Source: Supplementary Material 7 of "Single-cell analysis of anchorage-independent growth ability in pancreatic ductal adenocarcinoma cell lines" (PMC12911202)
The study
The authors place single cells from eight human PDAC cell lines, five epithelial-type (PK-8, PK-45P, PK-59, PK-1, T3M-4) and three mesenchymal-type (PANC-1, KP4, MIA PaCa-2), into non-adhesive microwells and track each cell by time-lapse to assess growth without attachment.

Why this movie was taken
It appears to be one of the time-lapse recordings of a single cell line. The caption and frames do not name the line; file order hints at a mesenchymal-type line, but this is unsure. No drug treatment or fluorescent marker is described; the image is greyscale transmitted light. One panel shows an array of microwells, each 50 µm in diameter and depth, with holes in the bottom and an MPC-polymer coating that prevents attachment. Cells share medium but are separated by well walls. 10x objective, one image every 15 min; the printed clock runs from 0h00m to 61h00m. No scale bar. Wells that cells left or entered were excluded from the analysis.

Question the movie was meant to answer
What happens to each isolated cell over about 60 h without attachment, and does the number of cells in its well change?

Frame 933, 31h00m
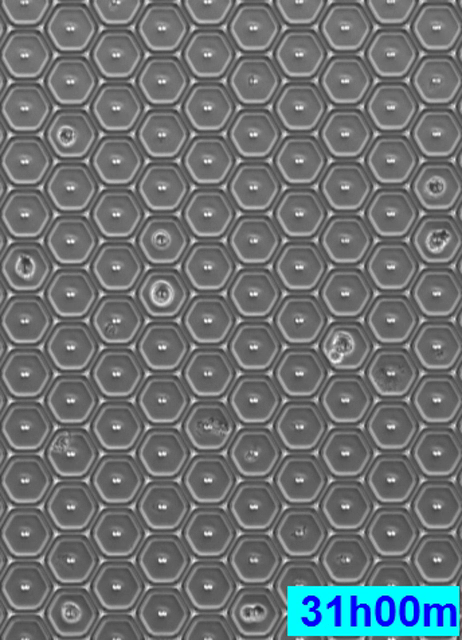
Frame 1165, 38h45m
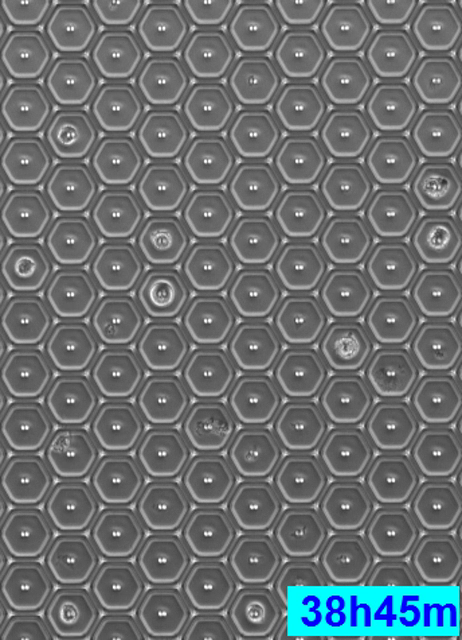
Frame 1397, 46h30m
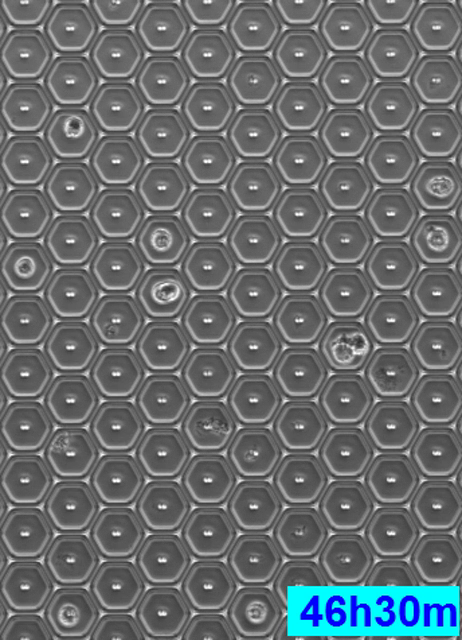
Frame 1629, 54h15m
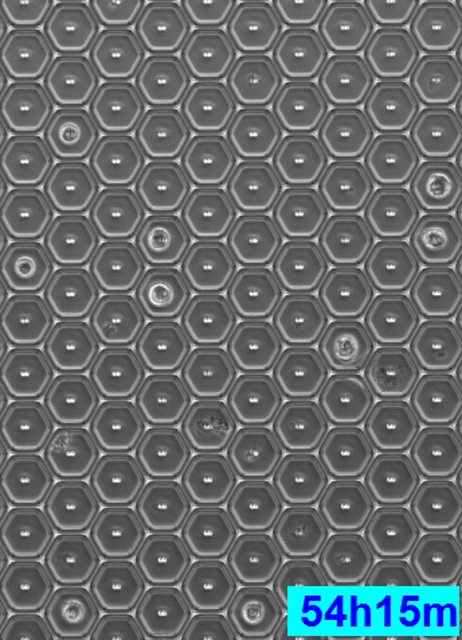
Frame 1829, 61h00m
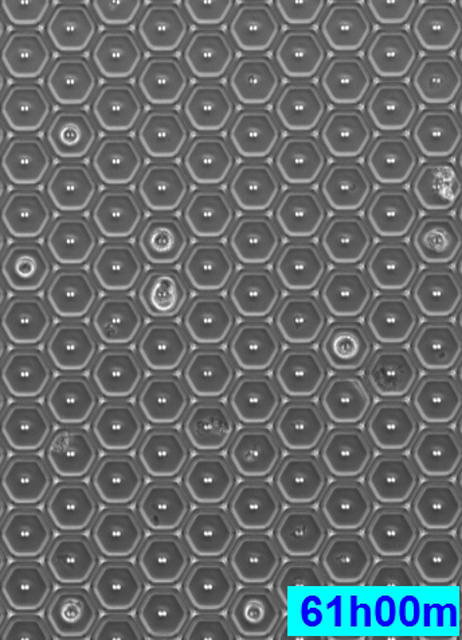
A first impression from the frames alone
A detached cell divides, then its daughters compact until they can pass for one cell for hours. Seen: a smooth sphere at 42h30m becomes two nearly equal spheres by 43h30m. They draw into an oval by 46h15m, look almost single around 48h45m to 54h, and show two units again near 59h15m to 61h00m. Known: detached cells can stall at abscission or stay in contact after division. Inference: either completed daughters adhere or stack, or a stalled or regressed cytokinesis leaves a bilobed or binucleate cell. Outline counts at one time point would then undercount growth without attachment, which is the study's readout.

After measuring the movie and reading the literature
Sister cells overlap and can look like one
One floating pancreatic cancer cell divided in two, and for hours afterwards its daughters pressed together so that at about four in ten time points their outline from above was as round as a single cell, before two parts were visible again.

What cannot be tested comes first: the movie has no z-stack, membrane or nuclear marker, so stacking, nuclear number and completion of abscission remain inferred. The finding rests on one clean division.

The event itself is real. In this field, which Fig. 3 identifies as PANC-1, the lower cell of the interior pair rounds and splits at about 42h45m into two near-equal bodies. They form a clefted pair for about three hours, become an oval by about 46h30m, look near-round at many points from 48h to 57h30m, and show two units again near 59 h.

Measured through time, the mother was round at 25 of 25 points, the fresh pair at 0 of 15, and the compact phase at 72% of 39. Over all 75 post-division points, 41% were round. Two undivided cells in the same frames stayed round, so focus does not create the shape changes. A divided pair in Suppl. 3 was round at 0 of 203 points.

Size gives mixed but informative evidence. Half the compact outlines (20/39; 16/32 after focus matching) are smaller than any mother outline, which a single re-formed sphere of unchanged volume would not produce. Yet 19/39 are not smaller, only 2/39 approach one daughter's disc, the smallest is poorly focused, and focus plus shared changes in the controls explain about 30% of the variance. I therefore narrow the claim: two sisters, or two lobes, press together, tumble, and partly overlap (about 75%). Regression into one cell is less likely but not excluded.

Other wells show this is not general. Of 12 clearly divided wells followed in four other movies, 10 stay visibly multiple at most times. One Suppl. 5 well, and one Suppl. 8 well late on, look similar by eye. The arrowed well in the main movie is single-like at 37% of 59 points, but was irregular beforehand and is weak support. One Suppl. 9 well does something different: its pair becomes one mother-sized round body for about 11 h.

The paper does not discuss this. Fig. 3 shows the focal well at 60 h as an unarrowed oval, and Table S1 describes counts after 60 h; an undercount is possible, not shown, because the authors also tracked wells over time. The image of Fig. S1 could not be opened.

The nearest opened paper, PMC3741384, already describes post-division lobes in suspension that become indistinguishable. What remains new is a time course in one PANC-1 well and a caution about counting. The Suppl. 9 merger is the better lead.

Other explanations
1. Abscission stalled, two nucleated lobes folded together: fits every outline; a sub-case of the best reading and not separable from it. My guess is a minority share (about 0.12 overall): PANC-1 carries activated KRAS (established knowledge) and activated Ras permitted abscission in suspension in fibroblasts (PMC6702736), an inference across cell types.
2. Furrow regression or re-fusion into one cell, later lobed again (about 0.12): predicts steady, round, mother-sized outlines as in the Suppl. 9 well; AR swings and 20/39 sub-mother outlines argue against, but 19/39 mother-sized outlines and possible volume loss keep it alive. No fresh mitotic sphere precedes the late two-unit phase.
3. Large bleb or non-nucleated fragment (about 0.04): near-equal bodies, about 18 h duration and sudden appearance after rounding argue against; no nuclear marker.
4. Cell-in-cell (entosis) with release (about 0.05): moving rim arcs could fit; sub-mother outlines argue against.
5. Focus or display artefact: cannot give the shape alternation (two controls stay round), but with shared changes in the controls accounts for about 30% of the area variance.
6. A second cell entering: not seen; the mother itself splits.

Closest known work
Nearest: PMC3741384 (opened, passages). Cytokinesis-blocked GD25 cells form two-lobed and multi-lobed cells in suspension; the Movie S2 legend says the two lobes are not distinguishable because methylcellulose promotes close association, and contacts are disrupted at mitosis. Same: post-division lobes in suspension that cannot be told apart. Differs: mouse line, methylcellulose, known abscission block; here human PANC-1, liquid microwell, abscission unknown. What is left as new is small: the time course and fraction of single-like time points in one PANC-1 well, and its meaning for counting.
PMC6702736 (opened, passages): detached BJ and BJ-LT fibroblasts stay joined by a septin-stabilised bridge and fold into clusters; BJ-LT-Ras cells divide.
PMC12191188 (opened, passages): MSCs complete cytokinesis in suspension; a minority are binucleate on replating.
Not opened, titles and openings only: PMC5505699, PMC5438690, PMC10690954.
No paper found that measures sister overlap as a counting error in single-cell microwells, in 8 searches.

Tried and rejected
Gradient and empty-well-subtraction segmentations followed the well wall; discarded. The two-cell well at x345,y347 looks single after about 49h30m; rejected as a stacking case because its second body breaks up and leaves toward the neighbouring well at frames 1473-1497. The Suppl. 9 merger is not a repeat of the focal finding: its outline is mother-sized and steady. The idea that the compact outline equals a single daughter's disc was tested and failed for most points (2/39 within 15%), so 'full stacking' was narrowed to 'partial overlap, tumbling'. One batch stopped on a crop at the image edge and was rerun with padding.

